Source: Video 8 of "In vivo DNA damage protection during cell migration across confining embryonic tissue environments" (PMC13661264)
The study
The authors film neural crest cells in living zebrafish embryos as they migrate through tissue spaces of different widths, and ask how the nucleus copes with being confined.

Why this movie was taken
It shows mid-trunk neural crest cells in the premigratory region, the dorsal area they occupy before moving into the narrow space under the somite. It is a comparison for a matching movie of migratory cells. Embryos are Sox10:KalTA4; UAS-nls-emGFP, so neural crest cells make a nuclear-targeted emerald GFP, shown in grey. The reporter normally sits in the nucleus; its signal in nucleus versus cytoplasm is used as a proxy for nuclear envelope integrity. No treatment is mentioned. Single panel, maximum projection of a confocal stack; anterior left, dorsal up. The first frame is a title card. Clock is hh:mm:ss and ends at 02:36:00; frames in such recordings were usually 3 min apart. Scale bar 10 µm.

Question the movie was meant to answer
In premigratory cells, what shapes do the nuclei take over time, and how is nls-emGFP distributed between nucleus and cytoplasm?

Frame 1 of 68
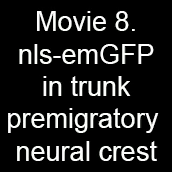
Trunk neural crest cells arise along the dorsal neural tube, lose their epithelial attachments and, in zebrafish, many then move ventrally along a medial path between the somite and the neural tube. Before that they sit in the dorsal premigratory area, which this study treats as the comparison for the narrow space under the somite. The nucleus is usually a cell's largest and stiffest organelle, so in a tight gap it must deform; the lamina and chromatin resist, and in other migrating cells strong squeezing can tear the envelope.

Here Sox10-driven KalTA4 activates UAS-nls-emGFP in the crest. Importins carry the reporter through nuclear pores faster than it leaks back, so an intact envelope keeps it concentrated in the nucleus. A rupture would let it spill into the cytoplasm, and repair would allow re-import. Mitosis also releases it, because the envelope disassembles, so a spill counts as rupture only if no division accompanies it.

If space is what stresses the nucleus, these cells would be expected to hold smoother nuclei and retain the reporter, though crowding or their own contractility could still deform them. This frame is only the title card, naming nls-emGFP in trunk premigratory crest, so nuclear shape and envelope state cannot yet be judged.

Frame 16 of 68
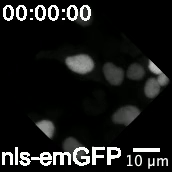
At the start of filming, these premigratory crest cells hold their reporter behind what look like intact nuclear envelopes: nls-emGFP fills each nucleus fairly evenly and drops sharply at its edge. Most nuclei are smooth ovals or near-spheres, roughly 6 to 11 µm long, without blebs or narrow constrictions, which fits little squeezing here. They are not perfectly round, though. The brightest tapers toward the anterior, and its posterior neighbour has a shallow dent, perhaps from cytoskeletal pull or contact with adjacent cells.

The brightest cell also shows faint reporter in its cytoplasm, outlining an anterior process. This is probably the small pool awaiting import or leaking through pores, visible because the cell expresses so much; a single time point cannot exclude an earlier rupture. Brightness differs widely between nuclei, down to a barely visible, lobed signal below the bright cell. Variegated UAS expression or depth probably explains this, so each cell's nucleus-to-cytoplasm contrast matters more than its brightness.

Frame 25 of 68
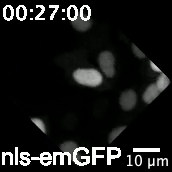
A faint premigratory cell ventral to the brightest one almost certainly divides, releasing its reporter and then regaining it. Its notched nucleus is still bounded at 3 min, but by 6 min its nls-emGFP has become a barely visible haze. Two faint signals lie about 10 µm apart along the anteroposterior axis at 18 min and are bounded nuclei by 24–27 min. Envelope disassembly, chromosome separation and re-import best explain this sequence, although chromosomes are unlabelled and the signal is near the display floor. In other work, follower trunk crest cells mostly divide before migrating (PMC9129880). This loss is therefore mitotic release rather than rupture.

The brighter nuclei are reshaped without such release. The brightest loses its anterior taper, is nearly round at 9 min, then becomes a smooth oval of about 11 by 7 µm. Its posterior neighbour bends sharply at 12 min, reopens, is notched again at 21–24 min and is a slim oval by 27. Such reversible changes suggest passing forces, probably actomyosin, microtubules or neighbour contact, rather than a fixed gap.

The cells are also motile: the bright nucleus drifts posteriorly and ventrally as its thin process gives way to a broader sheet, and its two posterior neighbours part by 5–6 µm each after 21 min. Neither it nor its nearest neighbour shows a cytoplasmic surge.

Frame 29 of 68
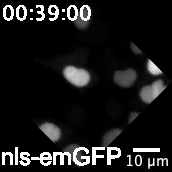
The premigratory cells are moving in different directions while their nuclei bend and retain the reporter. The brightest nucleus reverses its earlier posterior drift and travels about 4 µm anteriorly, as the faint sheet ahead of it narrows into a longer anterior process. Its posterior neighbour moves roughly 8–9 µm posteriorly and ventrally. The two were almost touching at 27 min, so contact inhibition of locomotion, known in other neural crest, could explain the parting, but independent motility would look the same.

The bright nucleus acquires a dorsal notch by 30 min, which then becomes shallower but persists at 39 min. The neighbour shortens from a slim oval, rounds up, then becomes notched dorsally. That notch forms as the nuclei separate, so contact between these two cells is unlikely to cause it; local cytoskeletal force, a centrosome-side indentation or an unlabelled cell could.

Neither cell shows a cytoplasmic surge of nls-emGFP, so these indentations appear tolerable for the envelope. The two faint nuclei left by the division stand out more clearly and occupy larger areas by 39 min, as expected if rebuilt envelopes keep importing reporter.

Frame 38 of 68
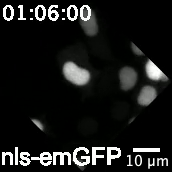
The brightest premigratory cell bends its nucleus strongly, then partly relaxes it, without any visible loss of reporter. The nucleus moves about 4 µm posteriorly and ventrally and becomes compact by 45 min. Its dorsal side flattens at 48 min, indents at 51, and by 57 has folded into a boomerang with a pointed posterior lobe. By 66 min the lobe has rounded and the bend has opened into a smoother bean, with the nucleus back near its 39 min position.

The hollow faces the broad dorsal sheet of the cell's own cytoplasm and deepens as the nucleus returns dorsally. This favours an internal cause, probably the centrosome and its microtubules or actomyosin pulling on the nucleus, although an unlabelled obstacle remains possible. The posterior neighbour slims, then broadens, while the most dorsal cell's elongated nucleus advances ventrally behind a faint process.

nls-emGFP stays sharply nuclear even at the deepest bend, so strong deformation occurs in this region without detectable envelope failure.

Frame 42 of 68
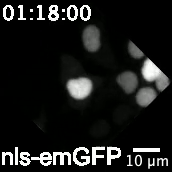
The brightest premigratory cell shifts its nucleus about 5–6 µm ventrally while continuing to reshape it. The bean turns until its long axis lies nearly anteroposterior by 75 min, then shortens within 3 min into a compact, heart-like form of roughly 9 by 8 µm. The dorsal hollow persists during this ventral movement, so indentation does not require dorsal travel. It still faces the cell's cytoplasmic sheet, which narrows to a taper while faint cytoplasm appears ventral to the nucleus. That keeps a centrosome or local actomyosin cause plausible.

The most dorsal nucleus also advances about 5–6 µm ventrally, whereas a faint ventral nucleus drifts posteriorly, so tissue drift alone cannot explain the motion. The posterior neighbour loses its notch and becomes a smooth oval, then forms a small anterior lobe at 78 min. This could be a local pull, a fold or an early bleb. nls-emGFP stays nuclear in these cells, showing no detectable rupture.

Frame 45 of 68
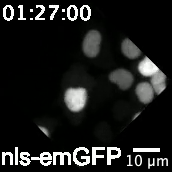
The brightest premigratory cell keeps moving its nucleus ventrally, about 4 µm in 9 min, while its dorsal face is reworked. The shallow hollow becomes a slanted face with a dorsal-posterior corner by 84 min, then a nearly flat edge at 87 min, while the ventral end stays rounded. Cytoplasm behind it broadens, and ahead of it forms a ventral taper. A flattened rear and rounded front suggest the nucleus is being pushed or pulled along within the cell, probably by actomyosin or microtubules, though an unseen neighbour could also flatten it.

The posterior neighbour's anterior lobe shrinks into a smoother oval by 84 min; by 87 min a broader lobe appears, with a notch on the antero-ventral side. This broad, reversible lobe, filled evenly with reporter, favours whole-nucleus bending over the early bleb I raised before. Neither nucleus visibly dims or floods its cytoplasm with nls-emGFP, so there is still no detectable rupture.

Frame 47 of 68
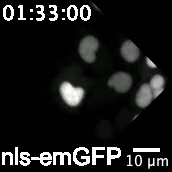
The brightest premigratory cell reverses its nucleus's ventral advance, bringing it back about 2–3 µm dorsally and anteriorly, and the nucleus folds as it returns. Its flat dorsal edge dents by 90 min and becomes a deep notch between two unequal lobes by 93, while the ventral cytoplasmic taper shrinks. The notch again faces the dorsal cytoplasm and deepens during dorsal travel, as at 51–57 min. This suggests, without proving, that the nucleus is driven against something stiff there, perhaps a centrosome-based array or contractile actomyosin. The most dorsal nucleus gains a similar posterior notch facing its own faint cytoplasm while moving ventrally, so indentation is not peculiar to one cell.

The posterior neighbour's notch nearly smooths out by 90 min, then its nucleus rounds up with a narrow anterior knob about 2 µm across. This knob reopens the possibility of a bleb, though a local pull would look similar. nls-emGFP still floods none of these three cells.

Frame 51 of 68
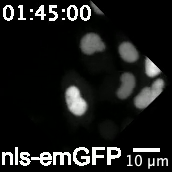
The premigratory crest nuclei keep folding and unfolding, and all three visible folds now face the cell's own cytoplasm. The brightest nucleus loses most of its dorsal notch by 96 min while shifting anteriorly. It then stretches dorsoventrally as its cytoplasm tapers at both ends, turns back posteriorly at 102 min and ventrally only by 105, when it is a waisted form about 11–12 µm long, indented mainly posteriorly. The cell is probably elongating along that axis, with the cytoskeleton drawing its nucleus out.

The posterior neighbour's knob broadens into a shoulder by 96 min, then the nucleus slims into a kidney shape curved around its anterior cytoplasm. That again favours whole-nucleus deformation over a bleb. The most dorsal nucleus nearly smooths at 99 min, then refolds sharply by 102. The followed nuclei all shift 1–2 µm posteriorly in those 3 min, probably partly by drift, so it hardly moves relative to its neighbours while folding. The fold partly opens by 105 as the nucleus moves about 1.5 µm dorsally. Folding without much travel of its own fits local centrosomal or actomyosin force better than being driven against an obstacle.

nls-emGFP stays nuclear throughout, even with the waist, so neither rupture nor mitotic release is detected.

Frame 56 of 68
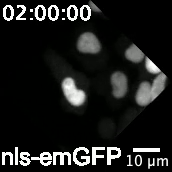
The brightest premigratory cell sends out a new anterior-dorsal process, and its nucleus follows. The nucleus first settles about 1 µm ventrally, and its waist softens at 108 min, then becomes a boomerang hollow by 114. Between 114 and 120 min, a tapering process extends about 12 µm beyond the nucleus while the ventral cytoplasm shortens. The nucleus moves 4–5 µm in the same direction, with its narrower lobe leading toward the process. This is probably forward pulling by microtubule motors or actomyosin, perhaps with rear contraction. The hollow forms before this advance and again faces the cell's broad cytoplasm, supporting a local internal force over collision with an obstacle.

The most dorsal nucleus's notch shifts ventrally and opens into a nearly flat face by 120 min. The posterior neighbour straightens from a kidney into an oval with a shallow anterior dent, moving about 3 µm anteriorly. nls-emGFP remains nuclear in all three, even in the roughly 4–5 µm-wide leading lobe, so there is no detectable rupture.

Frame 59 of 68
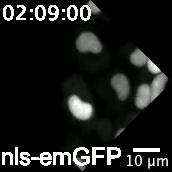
The brightest premigratory cell abandons its anterior-dorsal process and reverses, carrying its nucleus about 6 µm, mainly ventrally, in 9 min. At 123 min the process is still long, but a ventral-posterior taper has appeared. By 126 min the process tip has pulled back roughly 8 µm into a broad, blunt sheet, and the nucleus makes its largest step, about 3 µm. This order suggests protrusion switches sides before actomyosin contraction retracts the old front and helps drive the nucleus; loss of adhesion there is also possible. The last advance was therefore exploratory rather than committed.

The nucleus shallows its hollow at 123 min, becomes pear-shaped, then is a compact bean by 129, still hollowed toward the sheet. The most dorsal nucleus barely moves yet renotches toward its ventral cytoplasm, again favouring local internal force. The posterior neighbour straightens, then tapers ventrally. nls-emGFP remains sharply nuclear in all three, so even rapid retraction brings no detectable rupture.

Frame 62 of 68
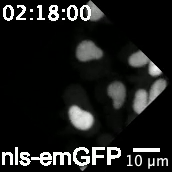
The premigratory nuclei shift ventrally almost together, so not all of this motion reflects individual migration. The three followed nuclei and the faint ventral one each move about 3–4 µm, and the brightest does so in fairly even steps. Tissue or embryo drift probably contributes, although nuclei further posterior move less.

Shape changes are still specific to each cell. The brightest nucleus lengthens by 135 min, then becomes a shallowly hollowed pear. The posterior neighbour becomes kidney-shaped, then by 138 min is waisted, with a ventral lobe about 3.5–4 µm wide, its notch facing the anterior cytoplasm and about 0.8 µm deep. A rounder nucleus posterior to it appears to switch its long axis from dorsoventral to anteroposterior between 132 and 135 min, although the field edge clips it.

The most dorsal nucleus's ventral notch becomes shallower, and by 138 min it forms a posterior lobe pinched slightly, by about 0.3 µm, from both its dorsal and ventral sides. A dorsal pinch lies away from its visible cytoplasm, so folds do not form only on the cytoplasmic side; cortical squeezing or an unlabelled neighbour may also shape them.

nls-emGFP fills even the narrow lobes without cytoplasmic flooding, so no rupture is detected.

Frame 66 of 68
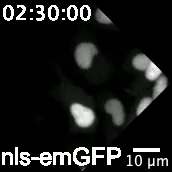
The premigratory cells move independently again. The posterior neighbour carries its nucleus about 6–7 µm ventrally, mostly after 141 min, while the brightest nucleus shifts only about 1 µm. Its narrow ventral lobe leads and broadens by 147 min, as though the cytoskeleton draws the nucleus forward through a locally squeezed region, though that lobe was present before the advance.

The brightest nucleus folds deeply toward its dorsal cytoplasm at 141 min, to about 1.1 µm, and reopens to a shallow dent within 3 min; nearly smooth at 147, it becomes a dented pear as the sheet extends anterior-dorsally. It has not followed this protrusion. The most dorsal nucleus rounds up by 144 min and notches sharply toward its ventral-posterior cytoplasm at 147. By 150 the notch is shallower and wider but has not closed; it now lies on the posterior face, the side where the cell's cytoplasm is broadest. That again fits local internal force.

A nucleus further posterior has a deep waist at 144 min, then appears as one oval by 147, arguing against division; overlap or the field edge could exaggerate the waist. No nucleus visibly floods its cytoplasm with nls-emGFP, so even these severe folds bring no detectable rupture.

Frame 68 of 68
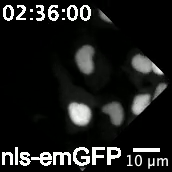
The premigratory crest ends filming with its nuclei still folding under local forces. The brightest cell narrows its anterior-dorsal sheet into a process reaching roughly 18 µm beyond the nucleus, yet the nucleus advances only about 1 µm, so protrusion remains poorly coupled to nuclear transport. That nucleus flattens dorsally at 153 min, then becomes compact with a small dorsal dent. The most dorsal nucleus lengthens into a kidney hollowed toward its posterior cytoplasm. The posterior neighbour barely moves but draws out a pointed anterior lobe, probably by cytoskeletal pulling; its even reporter fill favours bending over a bleb.

nls-emGFP stays nuclear in all three; a bright posterior nucleus shrinks only because it is leaving the field. My opening expectation of smoother nuclei therefore held only partly: over 156 min these nuclei deform repeatedly and reversibly, without detectable rupture or division in the three followed cells. Leaks shorter than the 3-min interval, or too small to see, remain possible.

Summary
Premigratory trunk crest cells keep nls-emGFP in the nucleus by continual import across an intact envelope, while cytoskeletal or neighbour forces probably bend the nuclei. Filming opens with mostly smooth, oval nuclei, but the posterior neighbour is sharply bent by 12 min. The brightest folds into a boomerang by 57 min, relaxes by 66 and folds again at 93. Its deepest folds, about 1.1–1.2 µm, come at 114–120 and 141 min. It reopens each time, so these deformations are largely reversible. One faint ventral cell almost certainly divides: its reporter disperses by 6 min, and two nuclei replace it between 18 and 27 min.

The cells also move, without settling on one direction. Between 114 and 120 min the brightest cell extends an anterior-dorsal process and its nucleus follows; by 129 min the process has retracted and the nucleus has returned ventrally. From 129 to 138 min several nuclei shift ventrally together, so drift probably contributes. By 156 min that cell has a new long process while its nucleus stays behind, the most dorsal nucleus is kidney-shaped, and the posterior neighbour has a pointed anterior lobe.

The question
Premigratory nuclei alternate among ovals, beans, hearts, kidneys, boomerangs and brief waisted or knobbed forms. They are therefore not uniformly smooth, even outside the narrow space. nls-emGFP stays strongly nuclear in all three followed cells. In the brightest, perinuclear cytoplasm stays at about 6–10% of the nuclear signal, with no sudden flooding, although nuclear signal rises by about half over the film. The only release seen is the probable mitotic one. Frames 29, 47, 54, 59, 63 and 68 show the shapes well; frames 16–27, brightened, show the division.

The movie answers the shape question clearly for these few cells, and the reporter question partly. The 3-min interval could miss brief leaks, near-saturated nuclei could hide small losses, faint cytoplasm may fall below the display floor, and projection can obscure folds. In the matching migratory movie a nucleus is drawn into narrow arms, far beyond any shape here, but a few cells in each movie cannot establish how often that differs.

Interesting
First, folds often face the cell's broader cytoplasm (93, 129 and 156 min), though not always. A centrosome, microtubules or actomyosin may indent the nucleus there. Confidence is moderate for the pattern and low for the cause. Imaging centrosomes, microtubules and myosin with a membrane marker, then locally ablating the centrosome or inhibiting myosin, would test this.

Second, protrusion and nuclear movement are only loosely coupled: the nucleus follows one process by 120 min but hardly follows another by 156. Adhesion or nucleus–cytoskeleton linkage may decide which protrusions commit. I am fairly confident of the observation, from one cell. Adhesion reporters and mosaic LINC-complex disruption could test it.

Third, deep folds pass without detectable leakage. In other cells the lamina has more area than a sphere of the same volume needs, which permits large shape changes without stretching (PMC10308086), whereas high curvature favours rupture (PMC8928808). Tension or curvature may therefore matter more than shape change itself. Applying this here is speculative. Volumetric imaging of envelope area and nuclear volume, faster imaging, an envelope-repair reporter and lamin perturbation could test it.

